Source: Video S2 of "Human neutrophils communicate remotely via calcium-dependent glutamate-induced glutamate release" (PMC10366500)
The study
The authors isolate neutrophils from the blood of healthy volunteers, keep them lightly attached to coated coverslips (a semi-suspension), and use patch-clamp and fluorescence imaging to test whether the cells signal to each other through glutamate.

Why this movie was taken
It illustrates live cells during an attempt to obtain a whole-cell recording with a glass patch pipette (tip about 1.5-3 µm). The operator moves the pipette, which passes in front of the objective and can distort the DIC image. Single panel, greyscale. The first frame looks like DIC, with pipette-like shadows entering from below; the last looks like fluorescence or changed illumination, with one bright round cell. The caption does not explain this change. Some cells in the study were loaded with Fluo-4 (calcium indicator), but its use here is not stated. No drug treatment is stated. Frame interval and scale are not given.

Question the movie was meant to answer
How do the neutrophil and the pipette tip behave relative to each other during the attempt, and does the cell's position or shape change?

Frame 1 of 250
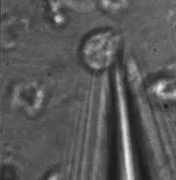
The cells are human neutrophils, short-lived blood leukocytes packed with granules around a lobed nucleus. A contractile actin cortex under the folded plasma membrane keeps a resting neutrophil round; in other work, chemoattractants or firm adhesion make that actin reorganise within seconds to minutes, so the cell spreads and polarises. Ion channels and receptors in the same membrane set its voltage and calcium entry, and the study asks whether glutamate released by one neutrophil acts on another. To measure such currents, the operator must press a glass tip against the membrane, form a tight seal by suction and rupture the enclosed patch. This is mechanically demanding on a small, motile cell that is only lightly held to the glass.

The target neutrophil is now rounded and unpolarised, with coarse texture from its granules and probably its nuclear lobes, and no obvious lamellipod or uropod, which suggests a largely resting cell. The pipette tip lies beside its lower flank, but the glass blurs that border, so neither contact nor a seal can be established, and the slight slant of that side may be optical. Several neighbours look more irregular or ring-like, perhaps because they are more spread, activated or at another focal depth.

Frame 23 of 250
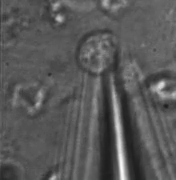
The target neutrophil holds its round, resting form while the pipette tip is moved across its lower flank, so its actin cortex shows no sign of reorganising into a lamellipod or being drawn into the glass. Late in the interval the pipette shifts sideways and the cell follows by only a small fraction of its diameter, while the neighbours stay put. That would fit a light push on a loosely held cell, but the moving glass also bends light at this border, so contact remains unproven.

The cell's flatter side looks rounder once the glass has moved, supporting the idea that its slant was largely optical. Its rim fades and returns and its interior texture changes along with the neighbours' contrast, which points to refocusing rather than granule release or swelling. The angular neighbour sharpens at the same time, so its outline gives no evidence of activation. A granular patch uncovered beside the pipette may be another spread cell.

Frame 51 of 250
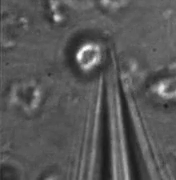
The target neutrophil stays round and unpolarised, but it now sits about a fifth of its diameter farther from the pipette, which lies along its flank. Most of this shift happens midway through the interval, as the tapered tip comes into view beside the cell, while neighbours drift much less. The glass, or fluid leaving it under the positive pressure commonly used on approach, probably nudged a weakly adherent cell, although defocus may exaggerate the distance. No lamellipod leads the movement, so crawling is unlikely, and no membrane tongue enters the tip, so a seal is not shown.

The granular interior gradually gives way to a bright ring with a broad dark surround, and the image of the tip changes alongside it. Once a brief refocus early in the interval has passed, the neighbours keep almost the same look. The cell and tip have therefore probably left the focal plane together, most likely upward, so that the tall, round cell acts as a lens. That would fit a cell riding on, or sticking to, glass that is being raised, rather than shrinkage, nuclear condensation or degranulation. It also weakens my earlier suggestion that ring-like neighbours were activated.

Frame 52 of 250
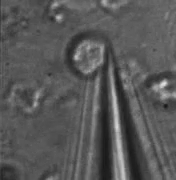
The target neutrophil keeps its rounded, unpolarised body in the same place, and its granular interior returns in a single frame. The ring gives way to a textured disc just as neighbouring cells and the granular patch beside the pipette also gain detail, so refocusing is the likely cause. This supports the earlier reading that the ring was a lens effect, and the returning texture argues against wholesale degranulation or nuclear condensation.

The cell's margin now reaches almost to the glass, while its centre has barely moved. Much of the gap in the previous note was therefore defocus, not separation. The flank facing the pipette looks straight, with a blunt corner below. The tip may be denting a soft actin cortex, but the dark edge of the glass could also hide a round margin. No membrane is seen entering the tip, so a seal remains unproven, and no lamellipod marks an active response to touch.

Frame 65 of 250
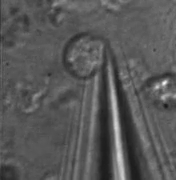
The target neutrophil stays round and unpolarised beside an almost stationary pipette, with no sign that its cortex has pushed out a lamellipod or begun crawling. Its granular interior appears to widen as the dark surround thins to a narrow rim, mostly early in the interval. The outer border moves out only slightly, and the neighbours change contrast at the same time, so a new focal plane explains this better than osmotic swelling or spreading.

A smoother area now stands out among the coarse texture, possibly a nuclear lobe excluding granules, though no nuclear dye confirms that. The persistent texture again argues against wholesale degranulation.

The flank against the glass looks softer midway, then straight again as the tip's bright core reappears farther up. The flattening therefore varies with focus, but its return keeps a shallow dent in the cortex plausible. No membrane is seen drawn into the tip, so suction and a seal remain unproven.

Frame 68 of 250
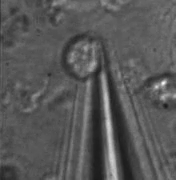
The target neutrophil largely holds its place as the pipette moves steadily sideways into its flank, by roughly a sixth of a cell diameter. Its far margin shifts much less, so the cell is not simply being carried along with the glass. Either weak adhesion holds it while the soft cortex yields, or the tip is sliding over the cell at another height. A smooth strip bounded by a straight line now crosses the granular interior on that side, which favours overlap with the glass, although a dent could lie beneath it.

The far side stays round, with no lamellipod or bleb, so this contact or near-contact has triggered no visible actin response. The granular area looks smaller and coarser inside a thicker dark rim. The neighbours keep the same contrast, so the focus has hardly moved; a small rise of the cell against the tip would explain the change better than shrinkage. The smooth area I suggested might be a nuclear lobe is no longer distinct, which weakens that identification. No membrane is seen entering the tip, so a seal remains unproven.

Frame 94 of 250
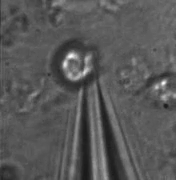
The target neutrophil is now being displaced, and probably lifted, at the pipette tip. It shifts by about a quarter of its diameter, first slightly back toward the shaft and then mainly sideways, while its neighbours stay put. Most of the sideways movement comes before the glass makes its own step the same way, so the shaft is not simply sweeping the cell along. A simple push cannot easily draw a cell toward the shaft; gentle suction, or membrane stuck to the tip or caught against it, is more likely. A seal remains unproven. The cell's hold on the coverslip, which seemed to resist the glass earlier, is evidently weak.

The bright ring and dark surround return as the image of the tip also changes, yet the neighbours look almost the same throughout. That favours cell and tip rising together, as earlier, over refocusing. The flank beside the tip shows a curved cleft and a notched outline, separating a bright strip from the ring. The tip may be indenting the soft cortex, although glass lying across the cell could split the ring optically. The far side remains smooth, with no lamellipod to suggest active crawling.

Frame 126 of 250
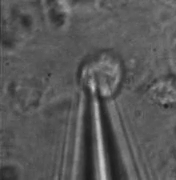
The target neutrophil has lost its fixed position relative to the pipette, so any attachment to the tip is loose. It moves about half a diameter sideways and slightly toward the shaft, fast at first and then slowing, while the glass initially drifts slightly the other way and the neighbours stay put. The cell thus passes from one side of the tip to the other. This weakens my earlier idea that the membrane was stuck or caught. Suction could have drawn it over the opening, or it may have rolled around the tip; no lamellipod suggests crawling.

As it crosses, a bright strip in line with the tip cuts through the granules. Midway the strip vanishes in one frame and the cell is clear of the tip and round. When the glass then comes back sideways, the strip returns with a shoulder and shallow notch. This on-and-off behaviour fits overlap or reversible cortical denting; no aspirated membrane shows a seal. The granular interior returned abruptly, in the same frame as the neighbours changed contrast, pointing to refocusing onto a cell now held at another height and again arguing against wholesale degranulation.

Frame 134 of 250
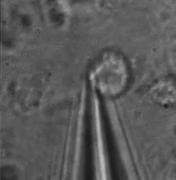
The target neutrophil slides sideways off the tip while the glass stays almost still, so the pipette is not pushing it along. Its body shifts by about an eighth of its diameter, mostly early, then nearly stops. The shoulder that lay across the tip disappears and the round body becomes a teardrop, with its corner pointing at the tip. Elastic recoil of a compressed cortex, rolling around the glass, or fluid flow from the pipette could drive this; the frames cannot separate them.

The corner stays beside the tip while the body moves away, which partly revives the idea that some membrane is held there by adhesion or gentle suction. Neighbours keep similar contrast, so refocusing alone is unlikely, though overlapping glass could sharpen the corner. No tongue of membrane inside the glass shows a seal. The far side stays smooth and granular texture persists, giving no sign of crawling or wholesale degranulation.

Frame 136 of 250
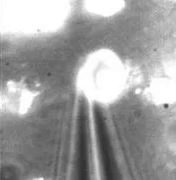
The target neutrophil keeps its teardrop shape and its place at the tip. It appears to jump sideways by about a fifth of its diameter, but the neighbours and the glass jump with it by the same amount and then come partway back. The viewed field has moved, not the cell, so this interval says nothing about whether membrane is held at the tip, and no seal is shown.

The target and most neighbours then become intensely bright within one frame. Excitation light has probably been added to the transmitted light, since the glass remains visible against a brighter background. Fluo-4 trapped in the cytosol would explain the signal, but the dye is not confirmed here. Simultaneous brightening argues against a calcium signal passing between cells, and saturation conceals differences in calcium. The target's apparent enlargement is probably glare, not swelling; its faint internal crescent cannot be assigned to the nucleus.

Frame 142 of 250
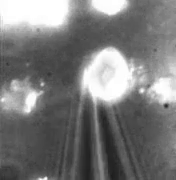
The target neutrophil keeps its place at the pipette tip and beside its neighbours, so this interval shows no new pulling, pushing or crawling. Neighbouring cells, target and glass all shift together by about a tenth of a cell diameter, almost entirely at the start, so the viewed field is still settling back after its jump.

The neighbours and background dim together as the glare recedes, which favours lower illumination or exposure over a fall in calcium. The target's apparent shrinkage is therefore not volume loss. Its internal crescent opens into a dimmer central patch, perhaps a dye-poor region or nuclear lobe, although a lens effect remains possible. The shoulder beside the tip persists as a bright strip, consistent with held or dented membrane or with glass overlap. No membrane inside the tip shows a seal.

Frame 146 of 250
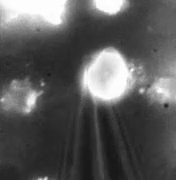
The target neutrophil stays docked beside the pipette tip with its teardrop body and bright flank strip unchanged, so nothing here shows crawling, pulling or membrane entering the glass.

The pipette and background fade steadily while the target remains very bright, which suggests that transmitted light is being turned down and light emitted by the cell increasingly dominates. That refines my earlier choice between lower illumination and lower exposure, and fits a dye held in the cytosol, such as Fluo-4, though the dye remains unconfirmed. Neighbours also lose brightness gradually, with no rise passing between cells, so the frames give no evidence of a calcium signal.

The small central patch in the target broadens into a smooth, slightly dimmer interior as saturation recedes. Its lost detail was therefore probably residual transmitted-light texture, which weakens the nuclear-lobe reading. A faint cap at the pole away from the pipette becomes clearer; it was already hinted at within the glare, so it is not good evidence of a new bleb.

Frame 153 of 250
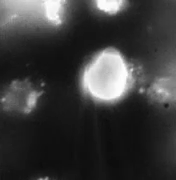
The target neutrophil keeps its teardrop shape and stays at the pipette tip, and its strong signal now clearly comes from the cell itself. The glass fades almost out of sight as transmitted light falls, while the cell dims only slightly. A dye held in the cytosol behind an intact membrane would explain so much retained light, arguing against gross rupture. The interior is near the camera's ceiling, however, so its evenness reveals little about where the dye lies. No bright tongue enters the pipette, so neither aspirated membrane nor dye escaping into the tip is evident.

The dark line separating the flank strip from the body fills in, so that split was probably refraction by the glass. The strip itself persists, and could be cytoplasm pressed beside the tip or cell light bent by the glass. The dimmer polar cap also persists, making a thin protrusion or an out-of-focus part of the cell plausible.

The spread neighbours remain dimmer and patchy, perhaps because they are thinner, have leaked dye or hold it in granules. Brightness falls gradually everywhere, with no sign of a calcium rise.

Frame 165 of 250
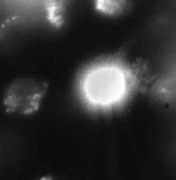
The pipette sweeps sideways beneath or across the target neutrophil by about a quarter of a cell diameter, and the cell does not follow it. After a slight shift with the glass, the cell is instead drawn toward the shaft by about a fifth of its diameter, fastest late, and its teardrop body shortens into a squat form, wider than it is long. The neighbours move only slightly, as a field shift, so the target's movement is real. Gentle suction, adhesion to the glass or rolling over the tip could pull it; no lamellipod suggests crawling.

An early focal change sharpens the granular neighbours and widens the target's halo, as expected if the target sits at another height from cells spread on the coverslip.

The cap at the far pole fades to a faint wisp as the body recedes, which could be a trailing membrane tether or retraction fibre, though blur is possible. The flank strip splits again, then disappears as streaks shift beneath the cell with the glass. This weakens my pressed-cytoplasm reading and favours cell light bent by the pipette. The retained signal argues against gross rupture; saturation hides modest calcium changes, and no seal is shown.

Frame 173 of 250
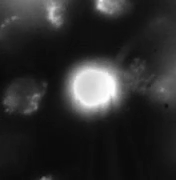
The target neutrophil is now carried mainly sideways, by about a quarter of its diameter, at a fairly steady pace while its neighbours stay put. No lamellipod leads the motion, so it is still being displaced passively, probably by contact with the glass or fluid flow, over a weak hold on the coverslip.

A notch opens along the flank near the pipette and stays almost fixed in place as the body slides past it, leaving a bright shoulder on the trailing side. That favours a nearly stationary edge of glass, either pressing into a soft cortex or bending the cell's light, over an actively formed bulge.

The faint wisp does not follow the cell and becomes separate from it, weakening my suggestion that it was a trailing tether or retraction fibre; it may belong to material or a thin cell already beside it. The signal remains strong, arguing against gross leakage, but no membrane in the tip shows a seal.

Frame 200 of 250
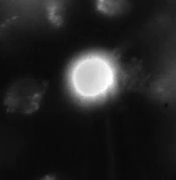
The target neutrophil now moves back away from the pipette shaft by about a quarter of its diameter, undoing nearly all of its earlier pull toward the glass but not its sideways slide. It moves quickly at first, slips partly back, then creeps on while its neighbours stay in place, so the cell itself moves. Its round body and the absence of a leading lamellipod still favour passive displacement, by the advancing tip, outward fluid flow or a released hold. The shaft's faint edge keeps its sideways position, so the glass is not sweeping the cell; whether the tip moves along its own axis cannot be seen.

The notch follows the cell along the shaft axis and becomes shallower, but stays in line with the shaft, leaving a slightly flattened flank. That supports my reading of a glass edge pressing on the cell or bending its light there, over an active bulge. The faint wisp stays put as the cell approaches, again suggesting separate material.

The neighbours dim and blur gradually while the target keeps a strong signal. Bleaching and a small focus change are plausible. Gross leakage is unlikely, but neither a calcium response nor a seal is shown.

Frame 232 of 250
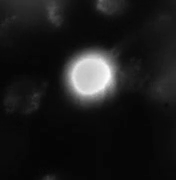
The target neutrophil has almost come to rest. Its body creeps only a few hundredths of a diameter farther while the neighbours stay put, so whatever displaced it has nearly stopped acting. It remains round and unpolarised, with no lamellipod or bleb: repeated handling has triggered no visible actin response.

At the start of the interval the shaft's last faint edge vanishes within a few frames as the background drops, so the remaining transmitted light has probably been shut off rather than the pipette withdrawn. Neither contact nor a seal can now be judged. The flank facing the pipette keeps a slight flattening; glass may still rest against a soft cortex there, or the cortex may not have fully rounded up.

After that step, the target's bright outline narrows by several per cent as neighbours fade gradually. Bleaching fits better than volume loss, and the signal that remains still argues against gross leakage. No cell brightens, so no calcium rise is evident. The wisp resolves into short, fixed streaks beside the target, perhaps a thin cell edge or retraction fibres left on the coverslip.

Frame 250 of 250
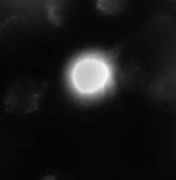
The target neutrophil has essentially come to rest, with any remaining creep barely distinguishable from frame-to-frame flicker. It is still round and unpolarised, without a lamellipod or bleb. Across the movie, pipette handling has therefore moved and briefly deformed a weakly held cell without triggering visible spreading or crawling.

The cell's saturated outline narrows by about another twentieth while its neighbours dim slightly, so fading or reduced illumination still explains this better than volume loss. The flank facing the pipette remains gently flattened, and the side next to the fixed streaks becomes very slightly flatter too. Either may be a slight change in the cortex, or true shape emerging as glare recedes. A thin curved edge sharpens on a neighbouring cell, so a small focus change may also contribute.

The strong signal still argues against gross leakage, and no cell brightens to suggest a calcium rise. With the pipette invisible, the movie ends without evidence of a seal or whole-cell access.

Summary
A resting neutrophil stays round because a contractile actin cortex tensions its folded membrane; recording its currents requires pressing glass onto that membrane and sealing it. The movie gives no frame interval, so times are frame numbers. The target began round and granular beside the tip (frame 1). It was nudged aside (23–51), indented or overlapped by glass (65–68), then displaced from one side of the tip to the other (94–126). Twice, before frames 52 and 104, cell and tip left focus together while neighbours did not, so the cell was probably lifted. It became teardrop-shaped as it slid off a nearly still tip (134). At frame 136 the target and most neighbours brightened together, probably because excitation light was added; as transmitted light was turned down (142–153), emitted light came to dominate. The pipette then swept sideways as the cell was drawn toward the shaft (165); the cell slid off the other way past still glass (173), moved back away from the shaft (200) and came to rest (232–250). It never formed a lamellipod or visibly crawled. Its retained signal, probably from a cytosolic dye, argues against gross rupture, although saturation hides modest leakage or calcium changes.

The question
The movie answers this partly. The target's position clearly changes: it shifts relative to largely stationary neighbours between frames 1 and 65, moves past the tip by 126, is drawn toward the shaft by 165 and returns along that axis by 200. Its sideways slides often occur while the glass is nearly still (126–134, 165–173), and when the glass swept across it (153–165) it did not follow, so any attachment was loose or intermittent. The shared sideways jump around frames 135–137 is movement of the whole field. Rising together with the tip is the best sign of contact. The outline also changes, from round to teardrop (134–153) and mostly back (165–250), with a slight flattening left on the pipette side, though glass overlap and glare blur the details. Contact is likely but unproven. No frame shows membrane entering the tip, only a faint shaft edge remains from 153 to 200 and none afterwards, so sealing and whole-cell access cannot be judged without the electrical record.

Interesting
1. The target is bright, whereas spread neighbours are dim and patchy (153–250). Similar bright round and dim patchy cells appear in the study's Fluo-4 movies, so this may be ordinary variation in loading: spread cells may be thinner, have lost dye or hold it in granules. Higher target calcium is also possible. The contrast is clear, its cause uncertain. Unsaturated confocal imaging with a calcium-insensitive reference dye, then ionomycin, could separate these.

2. The target is displaced and seemingly deformed repeatedly without a visible protrusive response, while in the study's companion movie cells in the same kind of preparation protrude and change shape freely. Its cortex may simply recover under tension. The study reports that a light pipette touch can evoke glutamate release, so a response without shape change is possible. I am moderately confident about the missing protrusion, less so about recovery. Controlled indentation with a live actin probe, unsaturated calcium imaging and latrunculin would test it.

3. Fine streaks stay beside the target as it moves (173–250), and a granular patch lies near the pipette (65, 165). They could be retraction fibres, a thin spread cell or debris; I have low confidence in any identity. Membrane and DNA dyes, with interference reflection microscopy, would show whether they are cell-attached membrane.

